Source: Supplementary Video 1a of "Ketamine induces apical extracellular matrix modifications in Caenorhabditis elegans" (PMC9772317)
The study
The author grows C. elegans from synchronised L1 larvae at 25 °C on bacteria-seeded agar plates with 2.5 mM ketamine or with M9 buffer as vehicle, and examines development, the vulva, neuron position and the cuticle, an extracellular matrix rich in collagens.

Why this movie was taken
It is the vehicle (no drug) half of a pair comparing movement with and without ketamine in rol-6 mutants, which carry a mutation in a cuticle collagen gene (allele e187 in the paper). Many freely moving worms are seen in a single brightfield view of a plate, with no fluorescent marker. The exact stage of the worms, frame interval, playback speed and scale are not given; no clock or scale bar is printed. Many frames are repeats (about 369 of 848 are distinct).

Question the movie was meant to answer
How do rol-6 mutant worms hold their bodies and move on the plate without ketamine?

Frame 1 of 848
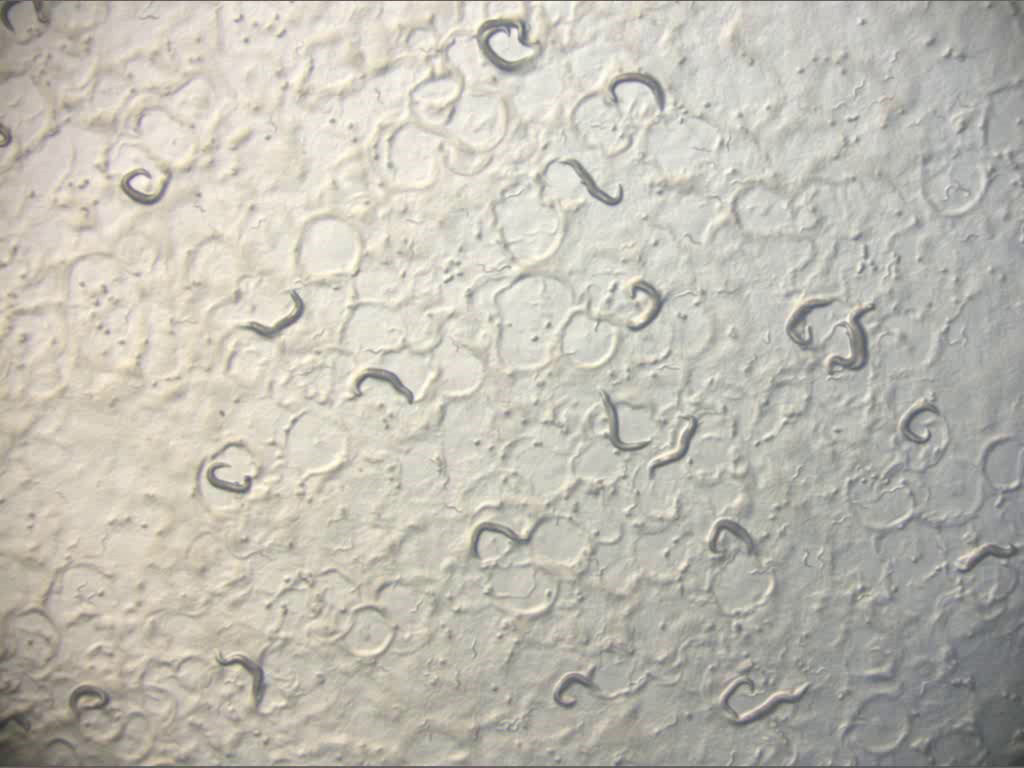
These rol-6 worms carry a mutation in a cuticle collagen, and the experiment asks how that altered coat shapes posture and crawling without ketamine. The cuticle is the collagen-rich exoskeleton secreted by the epidermis. It encloses a pressurised body, and the body-wall muscles beneath it pull on it through the epidermis. In a wild-type worm lying on its side, motor neurons alternate dorsal and ventral contraction, so a sinusoidal wave travels along the body and drives it fairly straight. In other work, dominant rol-6 mutations twist the animal along its head-to-tail axis (PMC13370748), and the helical cuticle of another roller, rol-1, makes crawling worms roll and circle on agar (PMC7341120).

Here, about two dozen worms are scattered singly or in small groups, and two of them lie pressed against a neighbour's flank in a shared groove. Most are bent into a C, a hook or a near-closed ring; about a third show S-shapes. Rounded loops, often about a body length or less across, are pressed into the bacterial lawn, and several worms lie along such arcs. The lawn thus records earlier circling, which fits the roller phenotype. A single frame cannot show rotation about the long axis, its handedness or speed, and a C-shape alone could also be an ordinary turn.

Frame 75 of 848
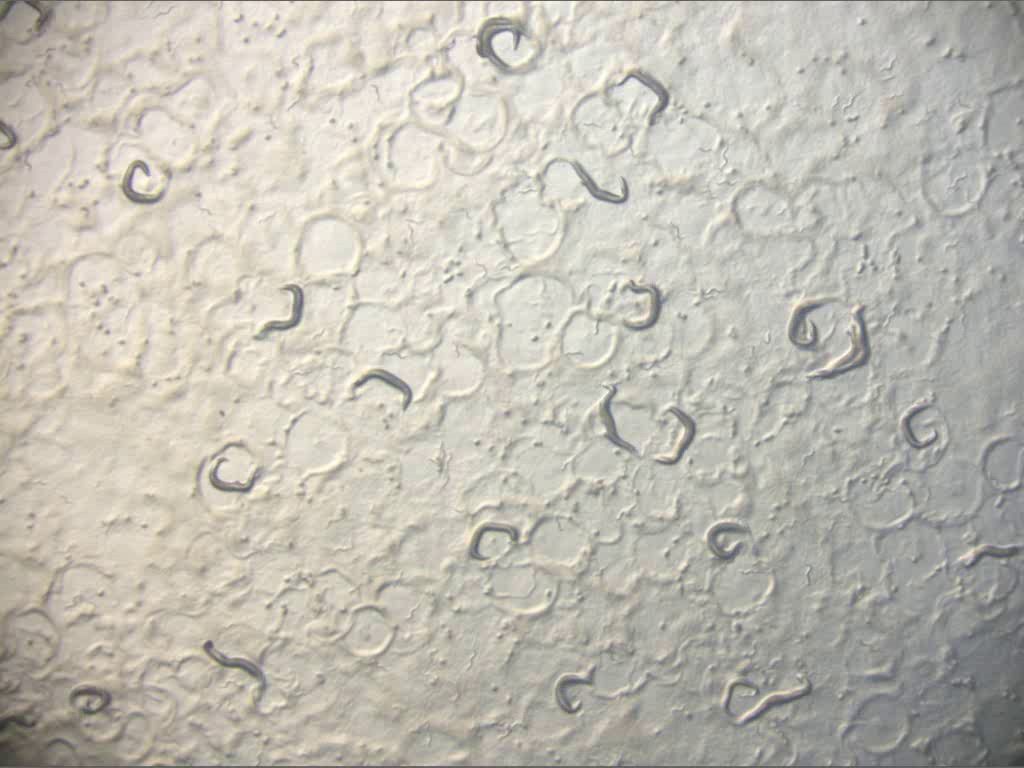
The worms are actively bending, but most of that muscle work goes into turning rather than travel: over this interval nearly every animal stays within about a body length of its start. Several keep a bend on one side while sliding along it. The worm on a ring left of centre advances around that ring, and one below centre right tightens from a hook into a near-closed coil. In the central pair, one S-shaped worm becomes a single C. Straightening also occurs: a worm near the lower left extends one end outward, and one of the right-hand pair unhooks its end, so the body is not locked in a curve.

A persistent one-sided bend is what helical twisting would probably produce, because rotation about the long axis keeps redirecting the dorsal–ventral wave. That rotation itself is not resolved here, and local search turns remain possible. Thread-like small worms and clustered ovals on the lawn are probably larvae and eggs, suggesting the large worms are adults.

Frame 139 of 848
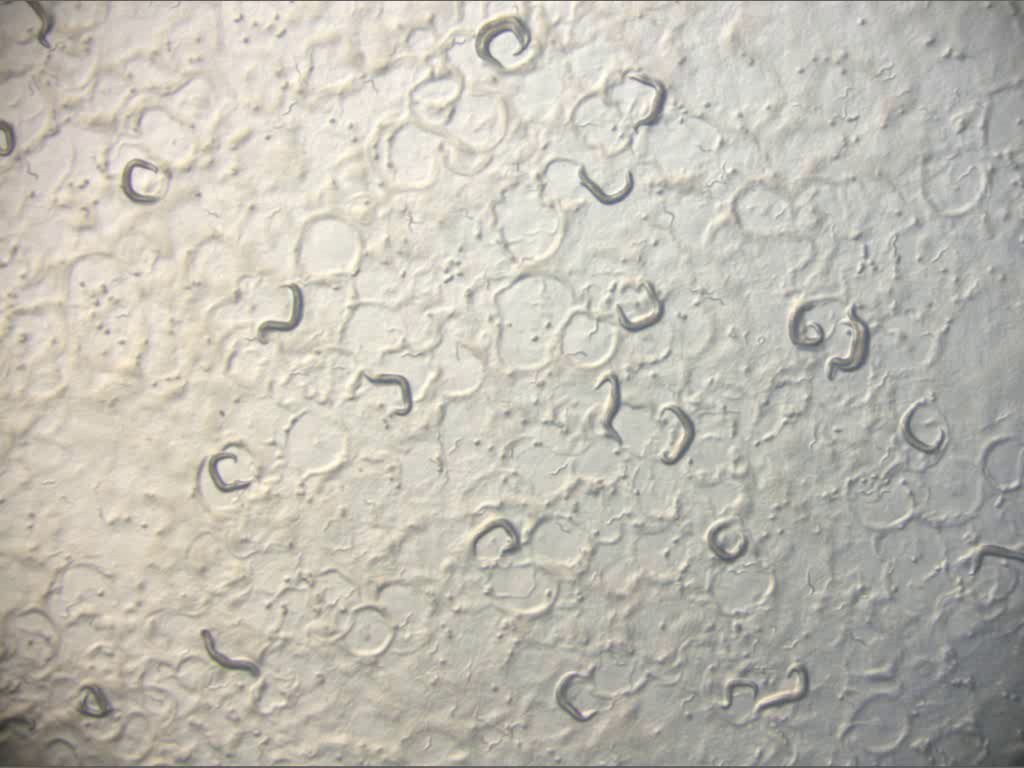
Worms can still reverse the side of a bend, so the mutant cuticle biases posture without locking the animals into one curve. The left worm of the central pair, bowed one way at the start, takes on opposing bends along its body and ends as a shallow S. In the right-hand group, one of the two worms lying side by side also gains an opposite hook at its lower end. Conversely, the worm above the centre loses its opposing bend and becomes a plain C. Probably the motor circuit shifts contraction to the opposite muscles, although a half-roll of the body would look the same.

Other animals stay curved one way while sliding along the curve. The coil below centre right rounds into a closed ring, its neighbour near the right edge feeds its lower end counterclockwise along its ring groove and opens into a broader arc, and the upper-left coil slides clockwise. Most worms still remain within about a body length of where they were. Probably the alternating muscle wave is intact but helical twist redirects its thrust into circling; slow feeding or local turning could add to the low travel, and axial rotation remains unresolved.

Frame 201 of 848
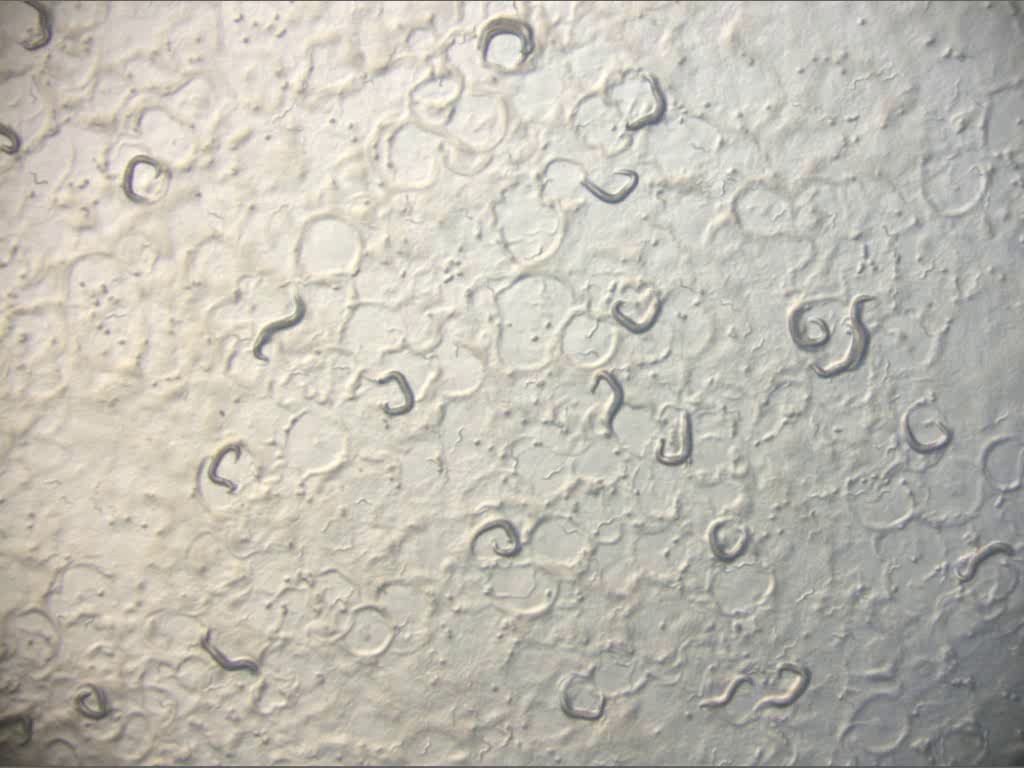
Bends now form at one end and the rest of the body follows, as expected if body-wall muscles are relaying a travelling wave despite the altered collagen coat. In the L-shaped worm left of centre, the lower end swings away from the body and later begins to curl back, while the sharp mid-body bend relaxes into an S. Its neighbour near the middle does the opposite: the lower end curls inward and the other end is drawn along behind, so travel feeds a tighter one-sided hook. Which end is the head cannot be told.

Both outcomes recur elsewhere. In the right-hand group, two worms lying flank to flank straighten together into what looks like one broad S, while the third stays coiled. One worm of the lower-right pair also becomes S-shaped as the other rounds its hook. The shallow S-shaped worm near the lower left barely changes, so activity differs between animals. Helical twist probably biases where the wave steers, but axial rolling is still not resolved.

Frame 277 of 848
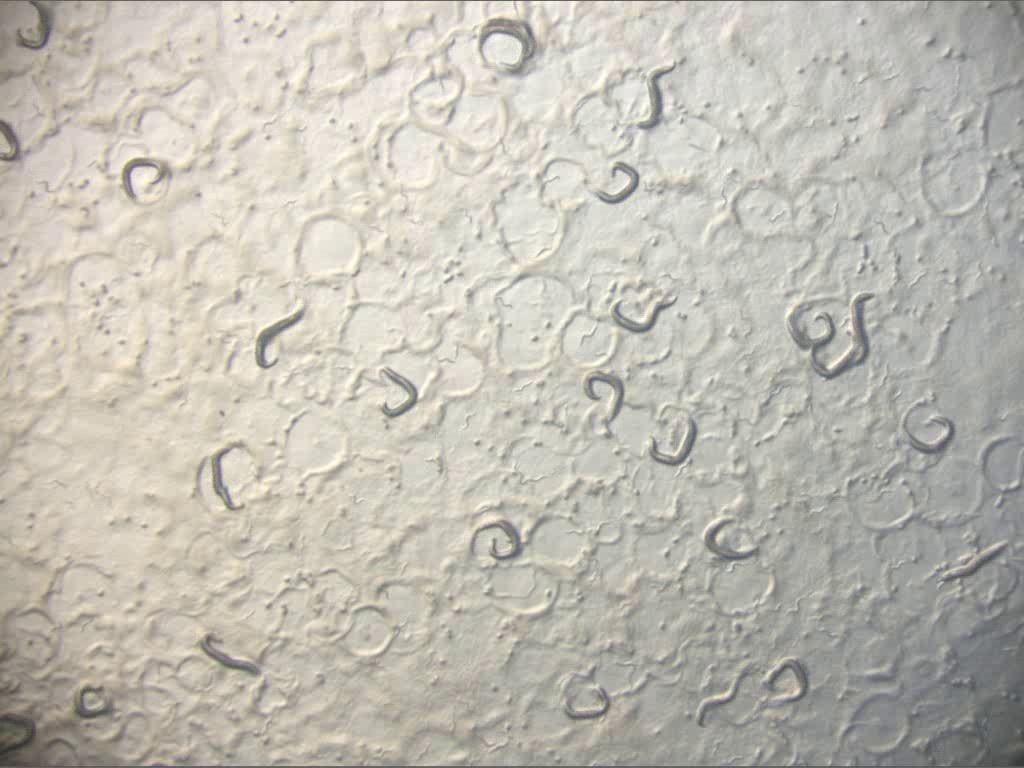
Two worms change direction on their own arcs, so the one-sided curve persists while travel along it reverses. The low-left worm had been sliding clockwise round its ring; its lower end now kinks outward, extends down the groove and takes the lead counterclockwise as the upper end is drawn in behind. The closed ring below centre right had been feeding counterclockwise; its leading limb now withdraws, and the ring opens into a C. Probably the motor circuit switched crawling direction, so one of the two senses in each animal must be backward, but heads are not visible.

Curvature also shifts along other bodies. The shallow S-shaped worm left of centre progressively curls its lower end into a hook while the rest holds its place. The upper-right hook swings its upper end outward into a gentle S, and the worm by the right edge loses its S and becomes almost straight. The curves are therefore not fixed by the mutant cuticle. The straightening may simply be muscle relaxing between bends; alternatively, axial rotation could be carrying the bending plane out of the agar plane, and this view cannot separate the two. The lower-left worm, earlier almost unchanged, now hooks its upper end, so its quietness was at least partly temporary.

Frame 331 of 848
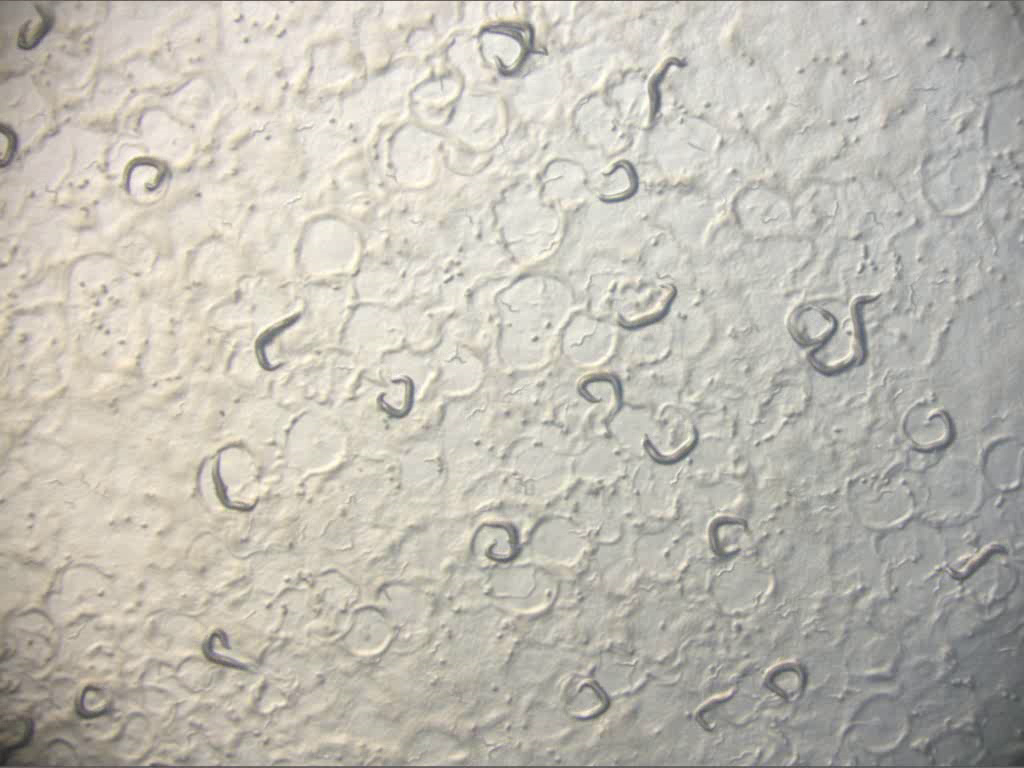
Several worms now move along their own arcs: one end curls forward, the middle keeps the same-sided bend, and the other end is drawn in behind. The worms are converting their muscle wave into circular travel. The right-hand worm of the central pair shifts around its curve this way, its upper end vacating the track as its lower end curls up. The C below and to its right follows its arc upward, and the worm on the low-left ring feeds its lower end farther round. These worms go round in both senses. Because heads are not identifiable, forward crawling cannot be separated from reversal, nor can roll handedness be inferred.

Probably, helical twist keeps steering the wave to one side, while surface tension and the worn lawn groove help hold the path. The nearly straight worm at the right edge bends into an S again, so its straightness was temporary. The lower-left worm tightens its hook. At the top, a free end now pokes out of the coil, revealing a second worm that had been nested against the first in the same groove. Rolling remains unresolved.

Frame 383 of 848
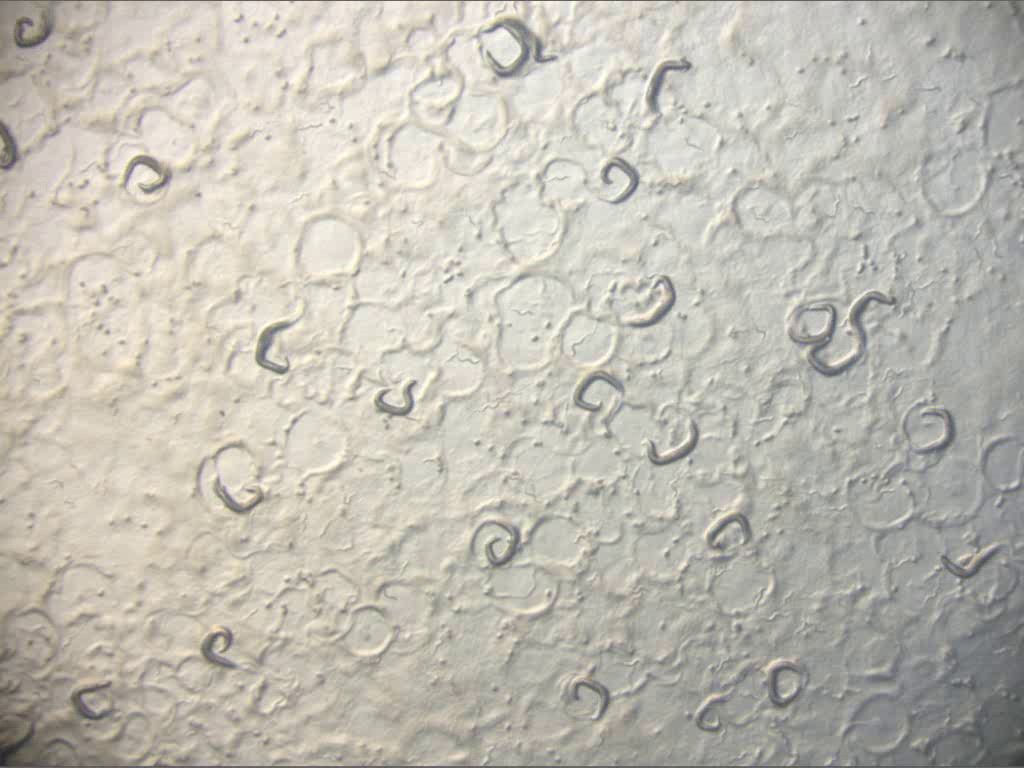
Worms keep sliding round their curves with the leading end tucked inward, and neighbours do so in opposite senses. The upper-left worm and the curled worm near the lower left wind clockwise, while the worm above the centre winds counterclockwise into a tight inner hook. The worm below centre right advances clockwise until its C has become an arch. The tucked end suggests bending is strongest near the end that leads.

In the right-hand group, what looked like one deepening S is two worms sliding apart along each other's flanks. The outer one sends its free end outward as the other stays curled beneath the coil, which becomes more angular. The second worm at the top likewise draws farther out of its neighbour's ring. The worm just left of the central pair, whose lower end had been leading clockwise, now pushes its upper end outward, so its direction may be changing.

The right-edge worm turns its S into a sharp V. Such corners show that curvature is not uniform along the body. Uneven muscle activation could produce them; helical twist tilting the bending plane is another possibility. Axial rolling remains unresolved, and net travel is still small.

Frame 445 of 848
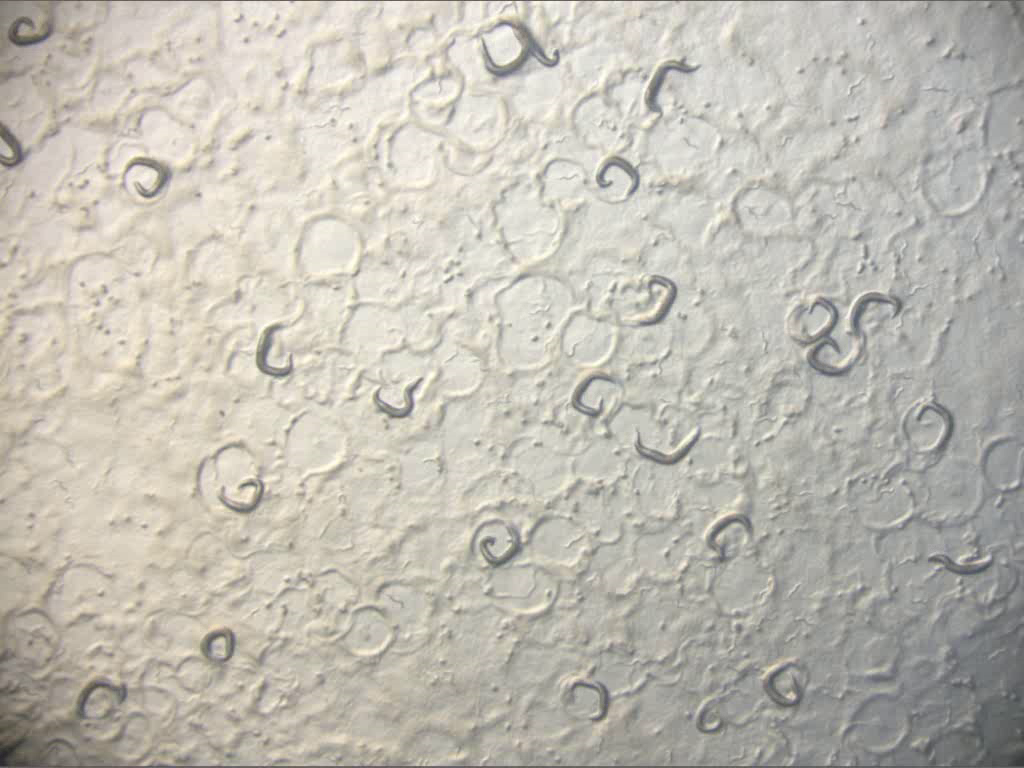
The worms' circular paths tighten or open as curvature spreads along the body, so the mutant coat biases turning without setting a fixed radius. In the small coiled worm near the lower left, the trailing end is steadily drawn in until the body closes into a ring, continuing its earlier winding. The worm on the low-left ring feeds its body round the bend while one end curls inside the old groove. It ends in a tighter coil than that track, so the groove alone cannot be setting its curvature; strong one-sided contraction, probably biased by helical twist, fits better.

The right-hand worm of the central pair instead sends its lower end outward while drawing its upper end down, opening a C into a broad V with a slight opposite bend at the leading end. The right-edge worm's sharp V likewise relaxes into a shallow S, so that corner was transient. The arch below centre right stops advancing clockwise and flicks its lower end outward. The worms that had lain flank to flank, at the top and in the right-hand group, keep sliding apart. Net travel stays short, and axial rolling remains unresolved.

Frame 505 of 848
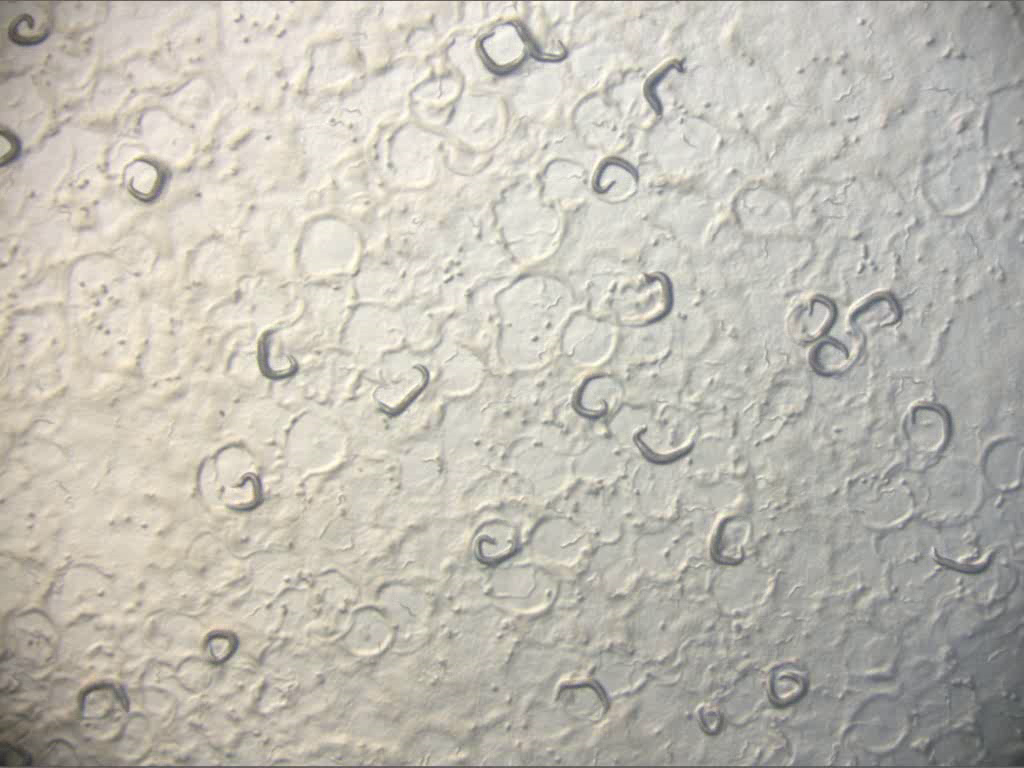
Two worms now travel back along their own arcs, so the body keeps its one-sided curve while the leading and trailing ends exchange roles. The worm left of the central pair shows this most clearly. Its lower-left end led earlier; now its upper right end points outward, then extends and curls inward, while the lower end loses its curl and is drawn in behind. The arched worm below centre right had been going clockwise. It now sends its lower-left limb downward and curls it under, turning the arch into a counterclockwise C. Probably the motor circuit reversed the wave in each, so one of the two senses must be backward crawling.

The extending end also changes the side to which it bends. That needs contraction to shift between opposing muscle sides, or the body to roll half a turn; in a roller both are plausible, and this view cannot separate them.

Curvature elsewhere is adjusted both ways. The broad V near the centre turns its left end inward as its right end shortens. The coil on the low-left ring opens into a hook, while the small lower-right worm closes into a ring. Net travel remains short.

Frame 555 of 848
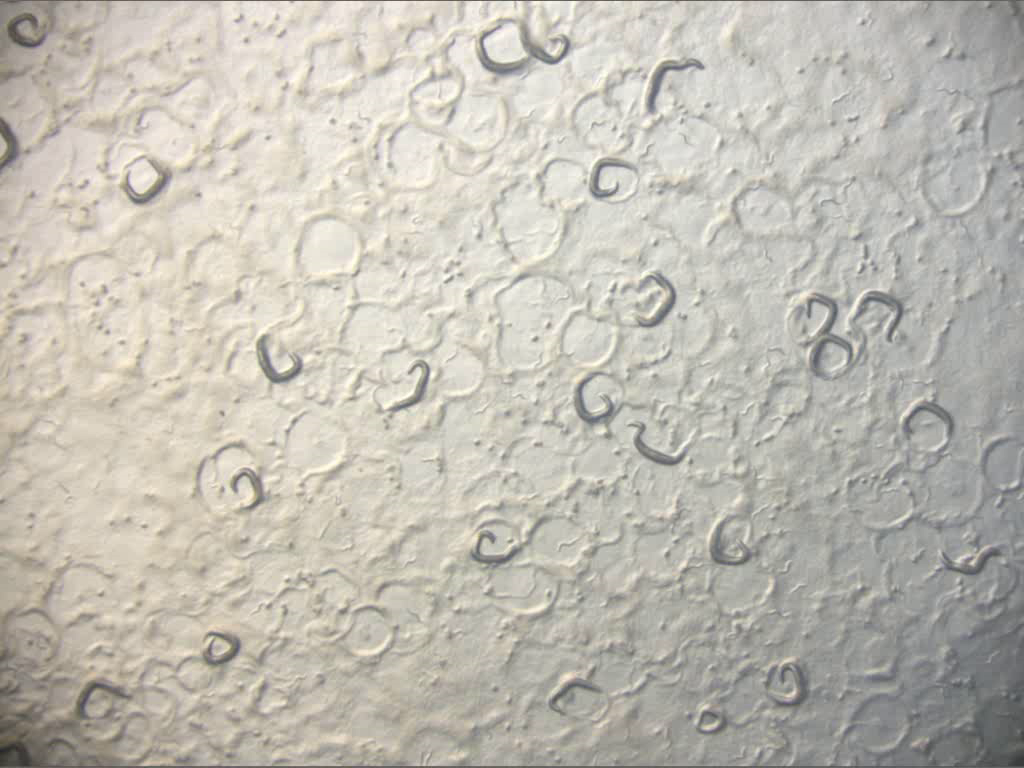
Several worms keep converting their bending wave into travel around a curve, with one end advancing as the other is drawn in. In the right-hand cluster the two worms that had lain side by side are now fully apart, so three animals are clear. The outer one steadily sends its right end down and around, becoming an inverted U, while the lower one winds into a nearly closed ring. The lower-centre arch pushes its left limb downward as its right limb withdraws, so this worm also follows its own bend.

One-sided curvature is still not obligatory. The worm near the top swings its upper end outward and lengthens, and the broad V near the centre turns its left end the opposite way while its right end is drawn in.

Several coils are angular, with straighter segments between corners, notably in the right-hand and upper-left animals. The corners do not stay put: they move along the body toward the trailing end, opposite to the direction of circling, and in well-resolved coils so far a fresh one passes about every 60–80 frames. That is how a relayed undulation would look when added to a constant one-sided curve, so the muscle wave is probably intact. Axial twist may still tilt parts of it out of the agar plane. Net travel remains short.

